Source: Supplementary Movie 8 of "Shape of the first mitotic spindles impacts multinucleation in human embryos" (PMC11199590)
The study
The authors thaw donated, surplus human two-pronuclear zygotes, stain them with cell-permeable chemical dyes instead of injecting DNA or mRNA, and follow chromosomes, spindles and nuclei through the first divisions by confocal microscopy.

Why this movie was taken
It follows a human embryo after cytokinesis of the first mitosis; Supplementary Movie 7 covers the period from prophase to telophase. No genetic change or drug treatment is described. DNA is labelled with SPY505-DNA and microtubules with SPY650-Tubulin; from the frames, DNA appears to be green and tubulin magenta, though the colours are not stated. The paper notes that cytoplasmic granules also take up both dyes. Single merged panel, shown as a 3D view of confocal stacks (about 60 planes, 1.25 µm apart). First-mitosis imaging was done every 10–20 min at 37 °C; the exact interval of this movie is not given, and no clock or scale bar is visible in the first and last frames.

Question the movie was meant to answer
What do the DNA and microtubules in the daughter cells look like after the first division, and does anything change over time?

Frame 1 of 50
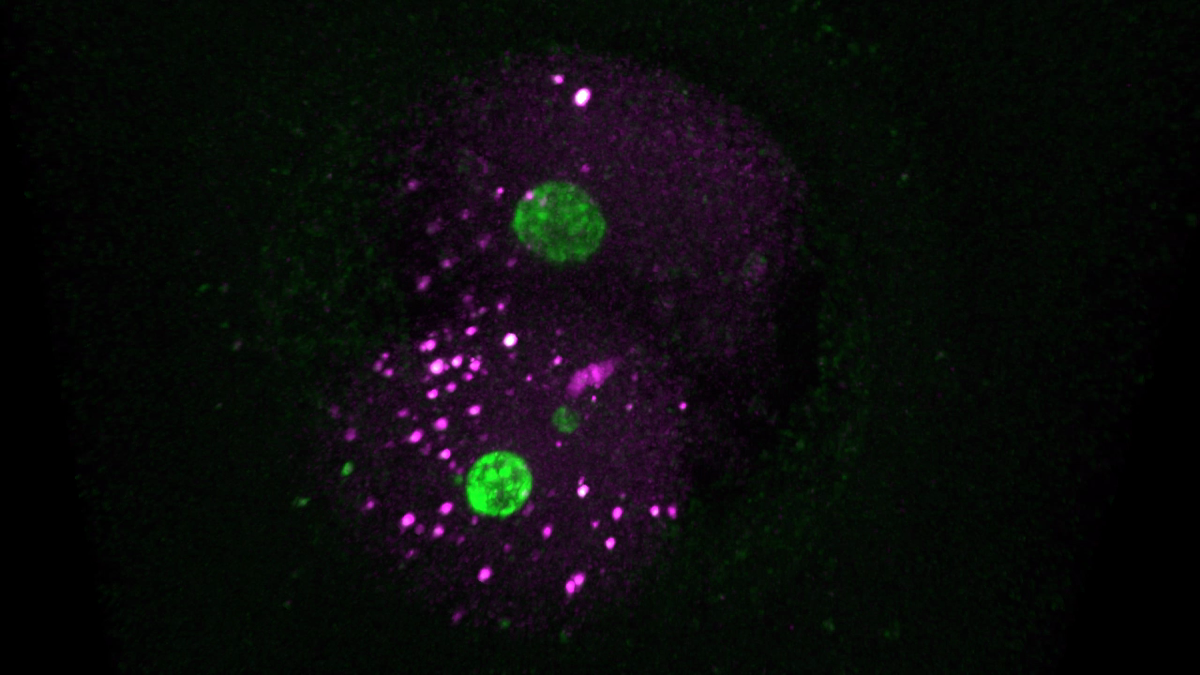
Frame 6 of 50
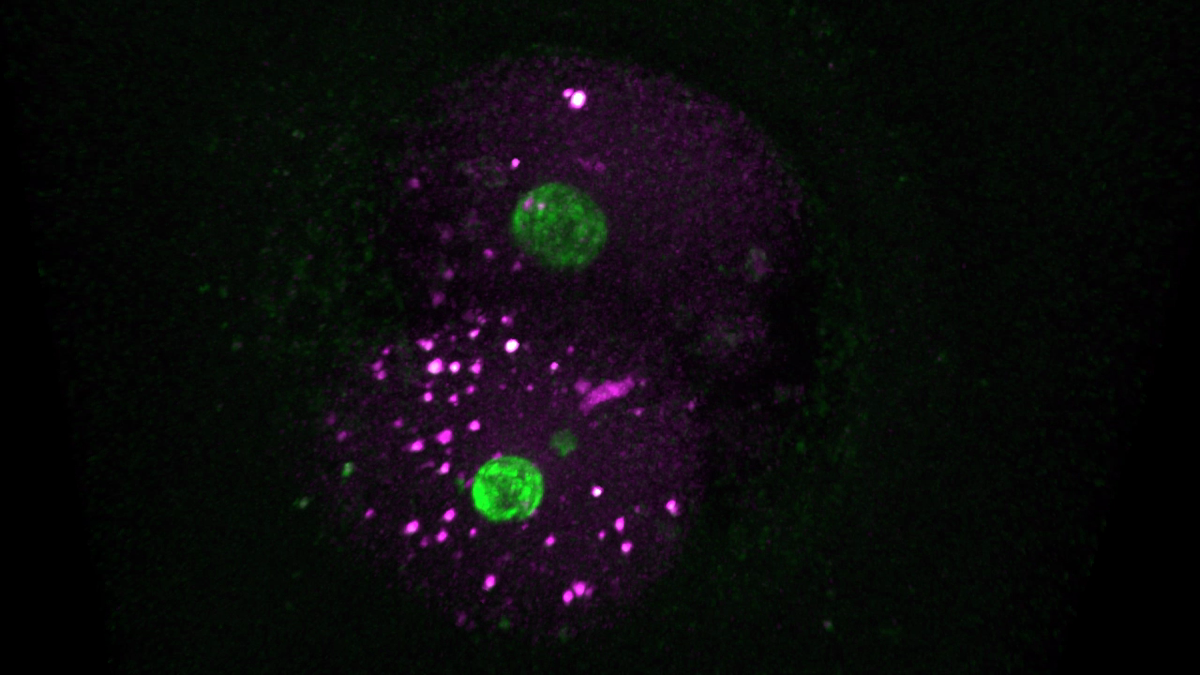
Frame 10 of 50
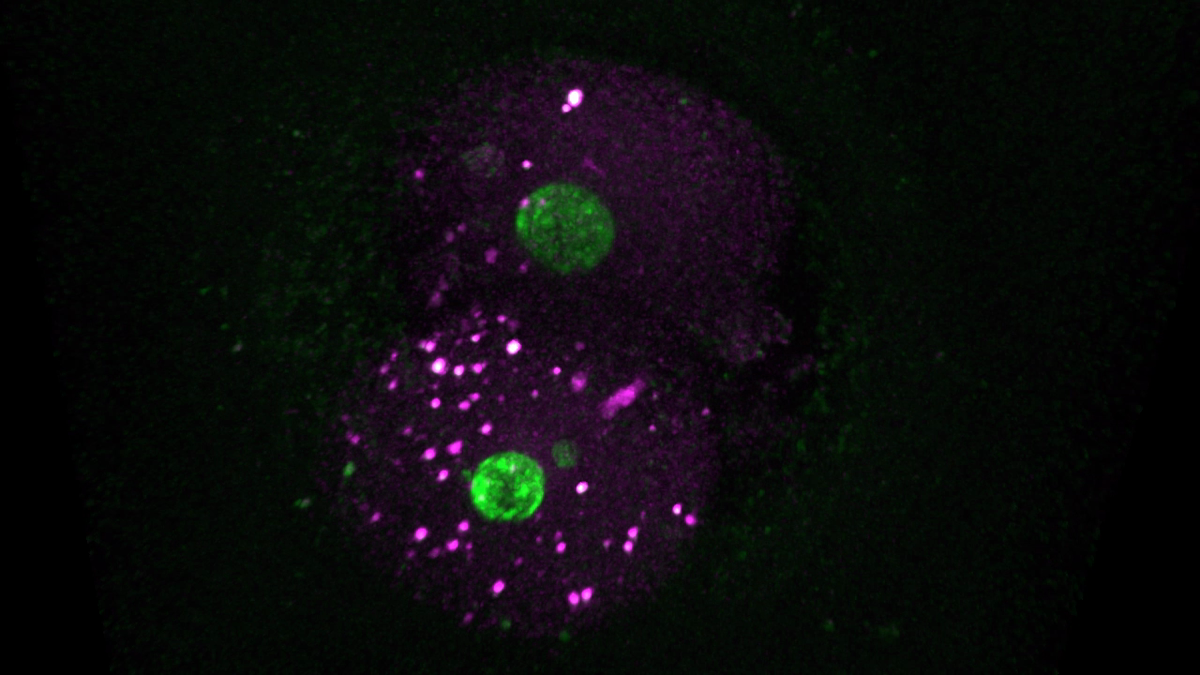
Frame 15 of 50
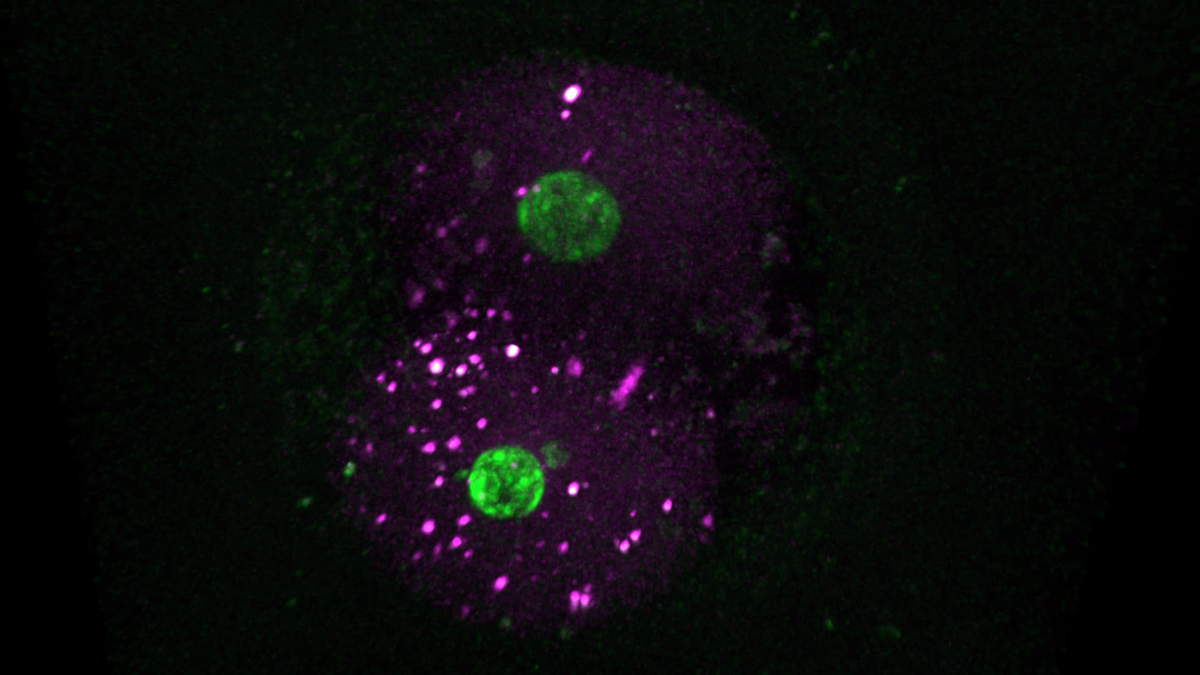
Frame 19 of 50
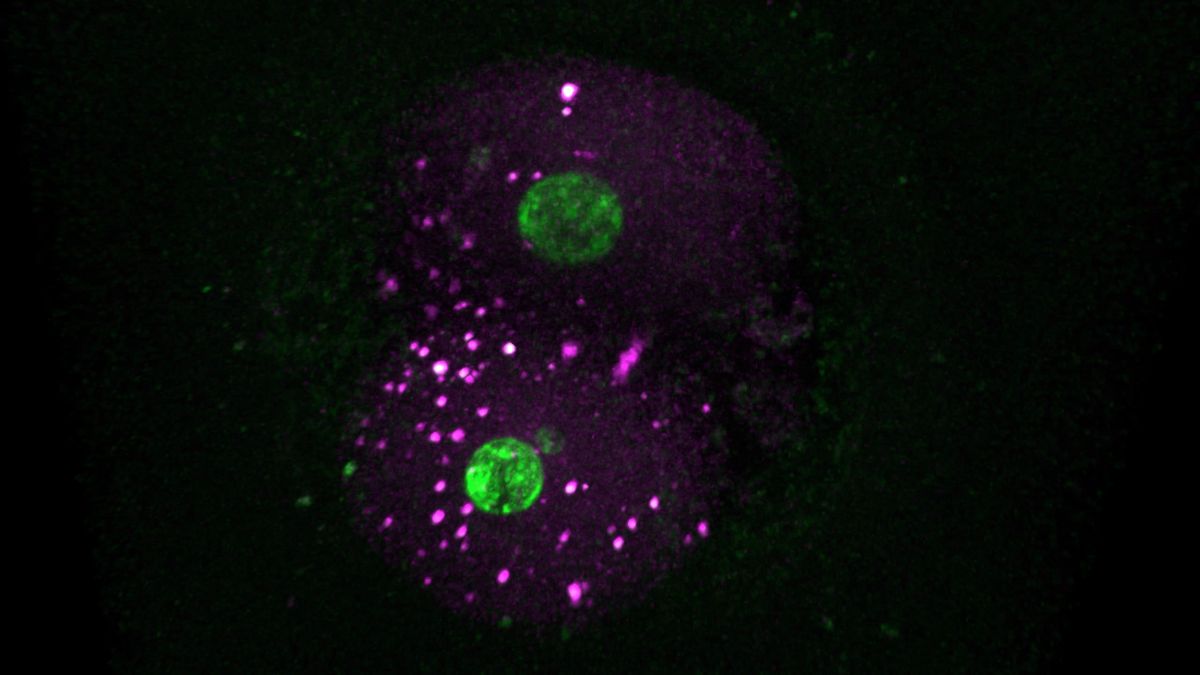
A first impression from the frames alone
The probable micronucleus meets the main nucleus, then reverses and separates again. Seen: the small DNA body starts clearly apart and moves inward until it touches or overlaps the nucleus at frame 15. It then drifts back toward the shared cell boundary. By my rough estimate from the contact sheets, the centre-to-centre distance is shortest near frame 15 and longer by frames 42-50, and a narrow gap is visible again. Its bearing from the nucleus also shifts, because after about frame 28 it stays almost still while the nucleus moves toward the boundary. The summary says it simply stays beside the nucleus, which misses this reversal. Inference: contact is not enough for fusion or capture. The growing nucleus may push the body away, or the two may be carried by different forces. Overlap in depth could mimic the contact.

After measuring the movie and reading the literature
Small stray nucleus nears main nucleus, never merges
In one cell of one two-cell human embryo, a small extra nucleus formed from a lagging chromosome moved close to the main nucleus without visibly merging, and just over half of the later increase in distance between their centres came from both bodies swelling, with a small gap reopening for an unknown reason.

Three decisive tests could not be run: true 3D distance, a nuclear-envelope marker, and a second embryo. Everything below concerns one micronucleus in one blastomere, seen in projection.

After the first division a small DNA body lies between one nucleus and the tubulin bundle left by the midzone. The paper identifies it as a micronucleus from a lagging chromosome; Movie 7, grouped with this movie in Fig. S5a, shows lagging DNA at the lower edge of the midzone.

The 50 frames hold 12 separate images. Disc fits confirm a non-monotonic path: centre distance falls from 92 to 54 px by frame 15, then rises to about 70 px. The early approach is large and survives correction for granule motion. The first reader saw this pattern correctly.

Two parts need correcting. First, touching or overlap is not seen. Fitted outlines overlap at 0 of 12 time points; the smallest gap is 1.5-2.5 px by fit and about 5-7 px by half-maximum profile, with a darker trough throughout. How close they were in depth is unknown. Second, the return is much smaller than it looks. The nuclear radius grows from 33 to 45 px and the micronucleus from 12.5 to 16 px, which supplies 52-60% of the later rise. The gap itself reopens by about 7 px by fit and 3-4 px by profile, the latter only about twice its scatter.

Why it reopens is unresolved, and the measurements disagree. In t5-t8, when most reopening occurs, the micronucleus moves outward 5-7 px per step relative to granules and the nucleus follows by 2-3 px; the excess over swelling is about 0-3 px per step. That leaves room for a push, transport or rotation. Later, one bright granule suggests that the nucleus leaves, but the multi-granule fit does not support this. Only 2 of 12 tracked granules show a comparable approach and retreat, so passive carriage is possible but not demonstrated. A diffuse tubulin haze lies near both bodies, without resolved fibres.

That the bodies stay unmerged is already in the source paper (Fig. S5a), and 89% of micronuclei in human blastocysts likewise stay apart. The idea that contact is insufficient for fusion remains untested, since contact was not shown. What is new is a single projected track, with no usable repeat in four other movies. I rate it a minor detail of a known outcome.

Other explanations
1. Depth projection or rotation (about 0.35 that it shapes the minimum or reopening). Projected gaps are lower bounds on 3D gaps for round bodies, so the final gap is real but closeness at t4-t6 is unproven. The changing bearing leaves this open.
2. Passive carriage by cytoplasm plus swelling (about 0.35 as the main cause of the later phase). For: 52-60% of the rise is swelling; 2 of 12 tracked granules also approach then recede from the nuclear surface by at least 10 px. Against: 10 of 12 do not, and the micronucleus moves outward relative to granules in t5-t8.
3. Push by the growing nucleus, perhaps through a cytoplasmic layer (about 0.2 as a contributor). For: timing in t5-t8. Against: a simple contact push would not open a gap.
4. Active microtubule transport (about 0.2 as a contributor). For: the peak of a diffuse tubulin haze lies 10-26 px from the micronucleus centre and 0-10 px from the nuclear surface from t4, brightening 48 to 61. Against: the haze peak is already 11 px from the nucleus at t2-t3, background also rises 35 to 44, and no fibres are resolved.
5. Edge-finding artefact for the whole pattern (about 0.05); for the small reopening alone it is more likely (about 0.2), because the half-maximum change is only about twice its line-to-line SD.
6. Fusion then separation: not supported; the trough persists and micronucleus mean brightness stays 75-86.
Shares overlap because contributors can coexist.

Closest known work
PMC11199590 (source, passages opened): same embryo, already states non-merging; no kinematics. PMC7618924 (passages opened), nearest outside paper: in human and mouse blastocysts 89% and 93% of micronuclei stayed in the cytoplasm and did not appear to fuse with the nucleus during interphase; same outcome at a later stage, no approach-reversal in the passages read. PMC10875028 (review, passages opened): lists persistence, fusion with the primary nucleus or relocation as fates. PMC4725495 (mouse): tried, not in the open collection; known only by title from that review. PMC7502055 and PMC9968706 (HeLa; search abstracts only): most micronuclei persist, a minority reincorporate. What is left as new is only the projected distance track of one micronucleus in one 2-cell blastomere.

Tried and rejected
Threshold-only segmentation under-fitted the later, dimmer nucleus; replaced by the two-disc fit. Projected overlap at frame 15: rejected (0 of 12 fits overlap; trough persists). Whole-embryo drift as sole cause of the approach: rejected by granule registration, though early matching is sparse (21 of 49, 24 of 61 inliers). My own earlier reading that late separation is mainly the nucleus leaving: withdrawn, because it rests on one granule and the multi-granule fit does not support it. Claim that any granule behaves the same: narrowed to 2 of 12 tracks. Movies 2, 6, 7 and 9 as repeats: unusable.

